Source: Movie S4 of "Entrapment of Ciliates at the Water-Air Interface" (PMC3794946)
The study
The authors film the swimming ciliate Tetrahymena thermophila (wild type, strain CH1) at the surface where the culture medium meets air, compare it with swimming inside the medium, and test whether responses to oxygen, responses to gravity or the physical properties of the surface affect what the cells do there.

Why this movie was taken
It is part of the description of cells at the water-air interface and the fluid around them. Living cells were filmed from above with an upright microscope, 10x objective (NA 0.30), in dark field, so cells and particles look bright on a dark background. The large bright ovals are the cells; the small bright dots are 1 µm beads added to show how the fluid moves. No surfactant treatment is mentioned for this movie, and the culture day is not given. Single panel, recorded and displayed at 22 frames per second (130 frames, about 6 s). No clock or scale bar.

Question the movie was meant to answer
How do the cells at the water-air interface behave, and how does the fluid around them, traced by the beads, move?

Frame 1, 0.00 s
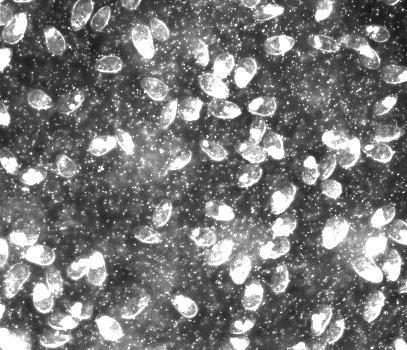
The system is a dense population of Tetrahymena at the water-air surface, each cell an oval, single-celled swimmer about 50 µm long. From other work, hundreds of cilia in lengthwise rows beat in coordinated waves, pushing fluid backward and driving the cell along a helical path at several body lengths per second. Separate oral cilia sweep particles into the mouth, where they are packed into food vacuoles. At this scale viscosity dominates, so flow persists only while cilia push. A freely swimming cell carries its disturbance with it, whereas a cell held in place would act as a pump. The experiment asks which of these the interface favours, with the 1 µm beads reporting the flow.

At this moment, dozens of cells share the focal plane, most lying with their long axis parallel to the surface. They point in many directions, so no common heading is evident, and some touch or overlap in small groups. Many hold strongly scattering bodies, probably food vacuoles, perhaps loaded with beads. Diffuse glows suggest more cells or material below focus. The beads are spread between the cells, mostly as points rather than streaks, with no obvious depleted zones. The cilia are not resolved, and one frame cannot show whether cells are swimming or held.

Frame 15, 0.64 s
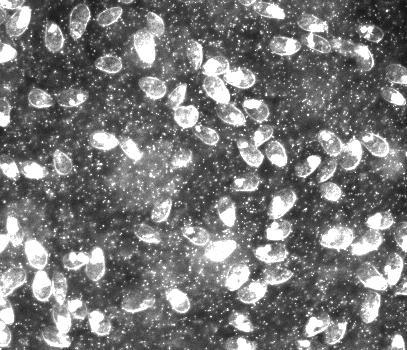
These Tetrahymena are held at the surface, and the ciliary drive that no longer carries them forward turns many of them and pumps fluid past them. A free swimmer should cover a few body lengths in 0.64 s, yet most cells shift by less than one and keep the same neighbours. About half swing their long axes clockwise in this view, the fastest by roughly 40-45°, others barely turn, and a few go the other way. A shared sense from different headings points to ciliary torque rather than Brownian jostling. Probably contact with the interface converts part of the normal roll, and crowding alone would not explain it, since isolated cells turn too.

The beads drift in smooth, curved streams, typically at about half a body length per second, faster beside cells and slower in open fluid. Most streams converge on one end of a cell, and a fan of them enters the cluster toward the right. Since these cells stay put, this flow is pumping rather than the wake of passing swimmers.

Trapping is not universal: one cell near the edge of the field vanishes almost at once, having swum off or left focus.

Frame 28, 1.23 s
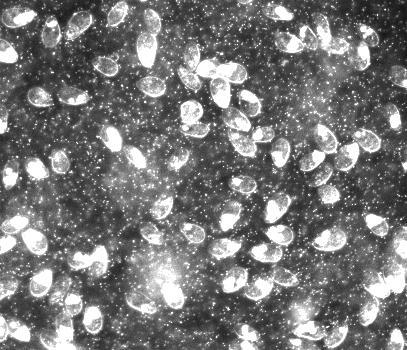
The interface holds these Tetrahymena only loosely, and its turning cells have not lost the ability to swim. One cell that had been touching a neighbour in the surface layer pulls away, blurs progressively as it leaves focus, probably diving into the medium, and covers more than three body lengths in 0.6 s. That is close to free-swimming speed, so permanent adhesion or weak cilia cannot explain its earlier stay. Contact with the neighbour may have tipped its front end downward, but that is a guess.

Most of the others keep their places, and many continue clockwise, the faster ones by roughly 45-50°, or about 80° per second, consistent with steady ciliary torque. A few turn the opposite way, some of them in contact with neighbours, so the handedness is a tendency, not a rule.

The pumping is polar. Beads approach the end of each cell that holds the brightest bodies at about 0.6 body lengths per second on average, while flow off the other end is weak in this plane. The bright bodies are probably food vacuoles near the mouth, so cells probably draw fluid in at the front.

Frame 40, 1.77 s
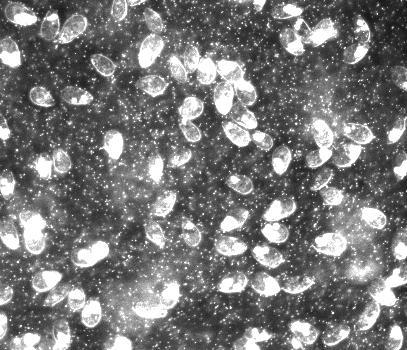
The Tetrahymena here seem to occupy two populations: surface cells held in place and swimmers moving freely below. Near the right edge, a diffuse glow passes under the turning cells, covering about one and a half body lengths in under 0.4 s, and a second glow follows. These are probably out-of-focus cells with their own halos, and they show that the surrounding medium permits fast travel. What holds the surface layer back is therefore local to the interface.

Many surface cells turn clockwise again, the faster by 25-50°, so the torque is sustained. Two touching cells in the central cluster also change places around each other, revolving roughly 40° or more in that same sense. Probably each spinning cell drags its neighbour through the viscous fluid between them. A few cells, including one that drifts about half a length, turn the other way.

The bead streams persist through this traffic, converging on the bright ends of stationary cells at about 0.75 body lengths per second. Little of that fluid leaves by the opposite end within the focal plane, so it probably turns down beneath the surface.

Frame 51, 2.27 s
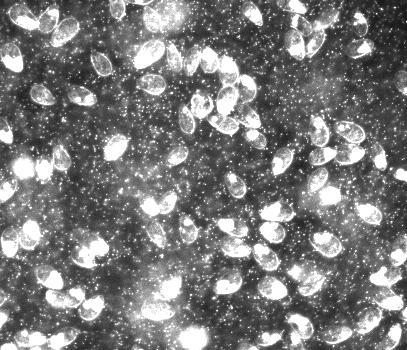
The surface layer is visited by Tetrahymena from the medium below. The second glow from the right edge crosses under a large turning cell, covers more than two body lengths and sharpens into a compact body beside an elongated surface cell, so it is probably rising. Another swimmer passes below the cluster nearer the right edge, and surface cells brighten one after another as it goes, ending with a small round one that has been there throughout. At the far left, a cell stacked over a neighbour creeps at first, then speeds off at roughly six body lengths per second while its outline blurs, so it is probably leaving the surface layer.

Near the centre, another cell travels about one and a half body lengths more slowly and ends against a neighbour, so an intermediate, gliding state also exists.

Many surface cells keep turning clockwise, the fastest by 20-45°, and the touching pair revolves further. A swimmer's passage does not visibly dislodge the cells above. Bead streams likewise continue. They run into a touching pair toward the lower left at about 0.7 body lengths per second.

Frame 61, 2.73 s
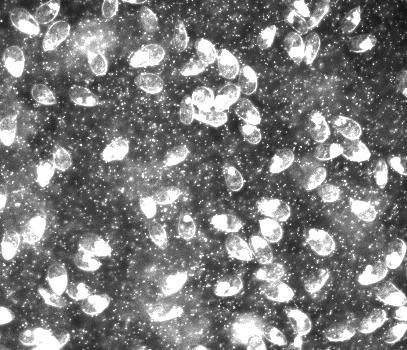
A swimming Tetrahymena can rise into the surface plane within half a second. The compact body that had come up in the lower right glides nearly one more body length, loses its glare and resolves into an oval lying against two surface cells, though whether it is held is not yet clear. The round surface cell nearer the right edge flares, then regains its old outline in the same place. It was only lit by a swimmer passing beneath, so a bright flash alone does not mean an arrival. At the far left, a bright cell spreads into a haze and vanishes while shifting only about a body length, consistent with a steep dive.

Reaching the surface does not ensure capture: near the top, a swimmer brightens, then blurs and travels on, covering about two and a half body lengths beneath surface cells that stay put.

Clockwise turning continues, many cells by 15-30°. One cell near the top instead swings roughly 110° counterclockwise while moving about a length, perhaps swimming a tight arc. The bead streams still converge on stationary cells at about half a body length per second.

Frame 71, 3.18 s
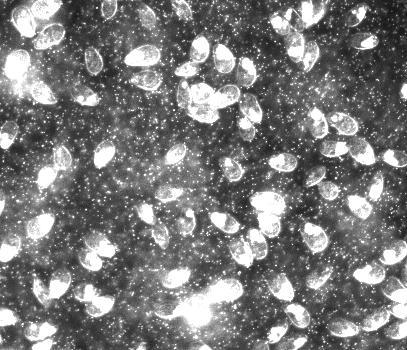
A Tetrahymena can visit the surface for well under half a second. In the lower right centre, the oval that had just surfaced against two cells blurs within 0.1 s, moves roughly one and a half body lengths and passes under another surface cell, so it had only paused. The cell it was touching stays sharp and turns about another 25° clockwise, so contact was not what held that one.

The swimmer that had lit the round cell reappears as a glow right of centre, travels nearly two body lengths, then lingers under a cell of the central group. Surface cells may briefly obstruct swimmers from below, though a steep path would look the same. By the upper left, a brighter swimmer keeps moving beneath several cells, which hold their places.

Near the top, an in-focus cell glides about one body length, again showing that attachment permits travel. Many others still turn clockwise, often by 15-40°. The beads keep streaming: fluid runs into the touching pair at the lower left at about 0.8 body lengths per second, and another stream heads toward the central group.

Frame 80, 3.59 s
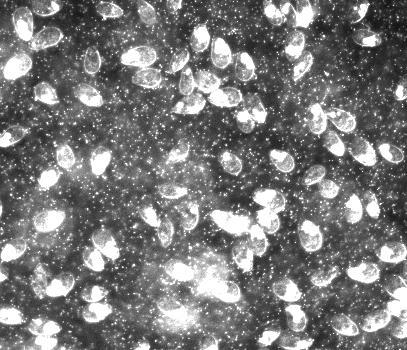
A swimmer under the surface layer can change course there without being captured and without freeing the Tetrahymena above it. The one lingering beneath the central group moves under the next surface cell, then turns sharply sideways and stops against a third, covering about one and a half body lengths in 0.4 s. That is slow for free swimming, so it is probably being deflected by contact or crowding, though an active turn would look similar. The cells it passed sharpen again, still in place.

In the lower centre, the glare separates into two fading hazes, so probably at least two swimmers were there, not only the departed cell noted earlier; both are likely descending. The upper-left swimmer has also gone.

Clockwise turning persists, often by 15-35°, with a cell at the top edge swinging roughly 100°. The crowded upper cluster rearranges, and one member turns about 40° counterclockwise, consistent with neighbours redirecting rotation. Above the central group, beads move together in one stream about three body lengths long at about 0.8 body lengths per second, so neighbouring cells' pumping probably merges into shared currents.

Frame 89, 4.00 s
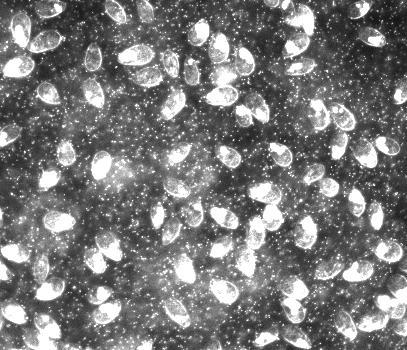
The Tetrahymena layer gains a cell that had seemed merely to be passing beneath it, so slow deflection among surface cells can precede capture. The swimmer stopped in the central group slides out from under its neighbour, travels less than a body length in roughly a quarter-second, then slows and resolves into a compact oval in the surface plane. The cell above stays, so it was not displaced. Probably the newcomer lost speed through contact and then levelled off against the interface, but whether it will spin is not yet clear.

The upper cluster loosens instead. One member drifts about half a body length while blurring and brightening, so it is probably tipping downward, while two neighbours turn 35-50° counterclockwise, one moving away. This again fits neighbours' contact or flow overriding the usual bias.

In the lower centre, the hazes fade and the surface cells remain, one turning about 50° clockwise, so passing swimmers did not stop its spin. The shared bead stream above the central group holds its direction and speed, near 0.85 body lengths per second, so the traffic has not interrupted the pumping that feeds it.

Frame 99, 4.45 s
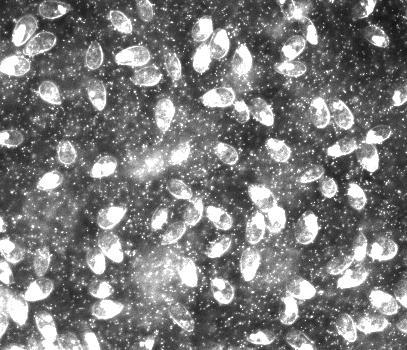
A gliding Tetrahymena can travel along the surface layer and still turn, so spinning in place and straight swimming are not the only options. The cell at mid-left stays in focus while covering nearly two body lengths. It leads with its bright end, speeds up along a curved path, swings roughly 40° counterclockwise and arrives beside a touching pair. Leading with that end supports reading it as the front, the end that draws fluid in on stationary cells. Several earlier counterclockwise turners were also moving, so travelling and stationary cells may feel the surface differently, though that is a guess. Near the right edge, a second cell glides, speeds up and enters the gap between neighbours.

Meanwhile a fast swimmer enters at the top and passes beneath two surface cells in succession without dislodging them. The captured newcomer in the central group remains sharp there but has barely turned.

Many stationary cells still turn clockwise, some by 40-50°, so the torque persists. Beads keep flowing toward the cells' bright ends at about 0.7 body lengths per second.

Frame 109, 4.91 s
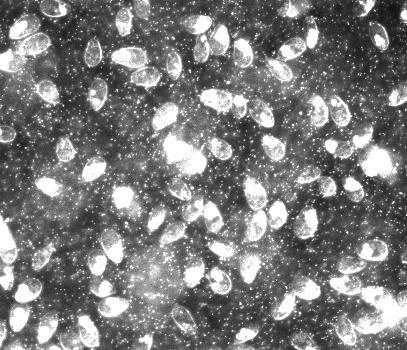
The captured Tetrahymena in the central group begins to spin. After barely turning for about half a second, it swings roughly 60° clockwise in 0.46 s without leaving its place, so surface contact can turn a former swimmer into a rotator.

Elsewhere, the fast swimmer emerges from under the upper cluster and travels about three body lengths, leaving a sharp cell in place. It slows slightly as it crosses under a lone surface cell, which holds position and turns roughly 30-35° clockwise, and ends beside a diffuse glow that had merged with a surface cell near the centre.

The mid-left glider travels on, then brightens and contracts from an oval to a compact disc. It has probably tipped end-on, which could be how a cell starts to dive. The second glider slips beneath its neighbours and is gone within 0.2 s. At the right edge, another swimmer enters and slows under surface cells.

Clockwise turning persists, reaching about 60-70° in one upper-cluster cell. Bead streams keep their speed while swimmers pass below, so the surface cells' cilia keep pumping.

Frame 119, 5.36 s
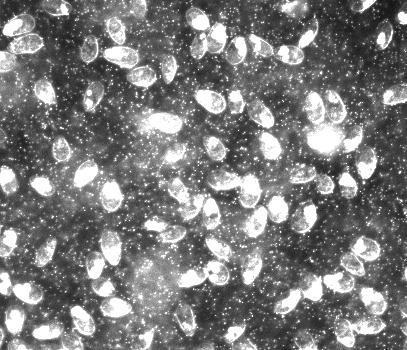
Tetrahymena at the surface can recover from tipping: the disc left of centre regains a sharp oval outline and stays nearby. It therefore levelled off again, so the end-on tilt did not become a dive.

The central bright pair separates. One member moves beneath a surface cell, resolves into a sharp oval and glides up against a large neighbour, just over one body length in 0.45 s. It has reached the surface plane but has not stopped, so capture is not shown. The other goes the opposite way beneath a neighbour, which still turns about 55° clockwise. Near the right edge, a swimmer lingers, then speeds up beneath other surface cells, leaving a sharp cell behind. Slowing below surface cells thus does not always lead to capture.

Clockwise turning persists, often by 20-40°, including cells well away from this traffic, so their own ciliary drive probably sustains it. The beads still converge on bright ends at about 0.6 body lengths per second. Cells that barely turn draw fluid in as well, so pumping does not depend on spinning.

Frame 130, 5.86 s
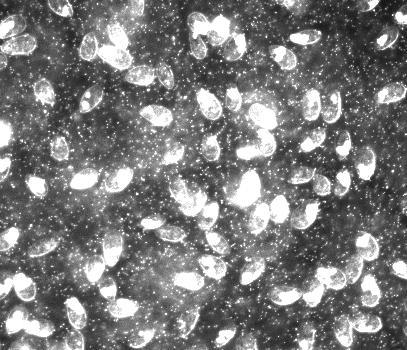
A Tetrahymena that reaches the surface plane can be lost from it again within half a second. The newcomer in the central group slides under its large neighbour, blurs and loses its own outline, so it has probably slipped below the interface. In the upper cluster, a sharp cell leaves its place, passes across one neighbour and overlaps another, about one and a half body lengths in 0.5 s. Right of centre, the glare separates into a surface cell that stays and turns roughly 25° counterclockwise, and a swimmer's haze that moves off and passes beneath the next cells.

Many cells away from this traffic still turn clockwise, often by 20-30°. Bead streams are as fast as at the start, typically half a body length per second, and still enter at the bright ends of stationary cells. Across these six seconds, then, the interface holds most cells nearly in place, where their cilia turn many of them and pump the fluid, while others arrive, pause or leave. Steady ciliary drive against weak, reversible confinement probably explains all three.

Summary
*Tetrahymena* drives itself with beating cilia, and at this water-air surface that drive mostly turns cells in place and pumps fluid past them. By 0.64 s most cells were holding position. Through the movie roughly half turned clockwise in this view, about a third barely turned and a minority went the other way, with faster ones near 80° per second. A shared sense, including in isolated cells, points to ciliary torque, although the cilia were not resolved.

The beads flowed in smooth streams throughout, typically at half a body length per second and slower away from cells. Streams converged on the bright, probably front, end of held cells and stayed as fast at 5.86 s as at the start. Stationary cells therefore act as small pumps.

The hold was reversible. One cell left at near free-swimming speed at 1.23 s and another at about six body lengths per second at 2.27 s. A swimmer that surfaced by 2.73 s was gone by 3.18 s, and another slipped below by 5.86 s. One that surfaced at 4.00 s stayed and began spinning clockwise by 4.91 s. Swimmers passed beneath surface cells without generally dislodging them. The system is a layer of confined, pumping cells that exchanges members with the medium.

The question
The movie answers it. Most cells at the interface stay nearly in place, many of them rotating, while a minority glide, arrive or leave. The frames from 0.64 to 1.77 s show the rotation best, and those from 2.27 to 4.91 s the exchange and one complete capture.

The fluid moves continuously, in curved streams drawn toward the cells, reaching about two and a half body lengths per second in the fastest beads. Neighbours' flows merge into currents several body lengths long (3.59-4.00 s). This can be read only by following beads at the full 22 frames per second; at half-second spacing they look like unrelated points. Only the focal plane is seen, so the downward part of the flow is inferred. Why the interface confines cells remains open. Another species, *T. pyriformis*, also accumulates beneath an air-liquid interface (PMC8622496).

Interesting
1. Stationary cells turned clockwise about four times as often as counterclockwise, whereas clearly gliding cells showed no such bias. *T. thermophila* rolls with a fixed, right-handed sense as it swims (PMC8531007), so roll plus surface contact could set the default. I am confident of the bias and unsure of the cause. Test: compare air and glass surfaces, with camera orientation verified.

2. Pumping and turning appear separable. Cells that barely turned drew fluid at least as strongly as turning ones, and one held its heading within about 25° for four seconds while pumping. Confidence is moderate, from about twenty cells. Test: image ciliary beating beside bead flow, including in motility mutants.

3. Fluid entered at the front of held cells but little left in the same plane. The cells may tilt or beat so that they push surface water downward, which could mix food and oxygen below. Confidence is low about the downward path, which was not seen. Test: repeat the bead tracking at several depths or from the side.

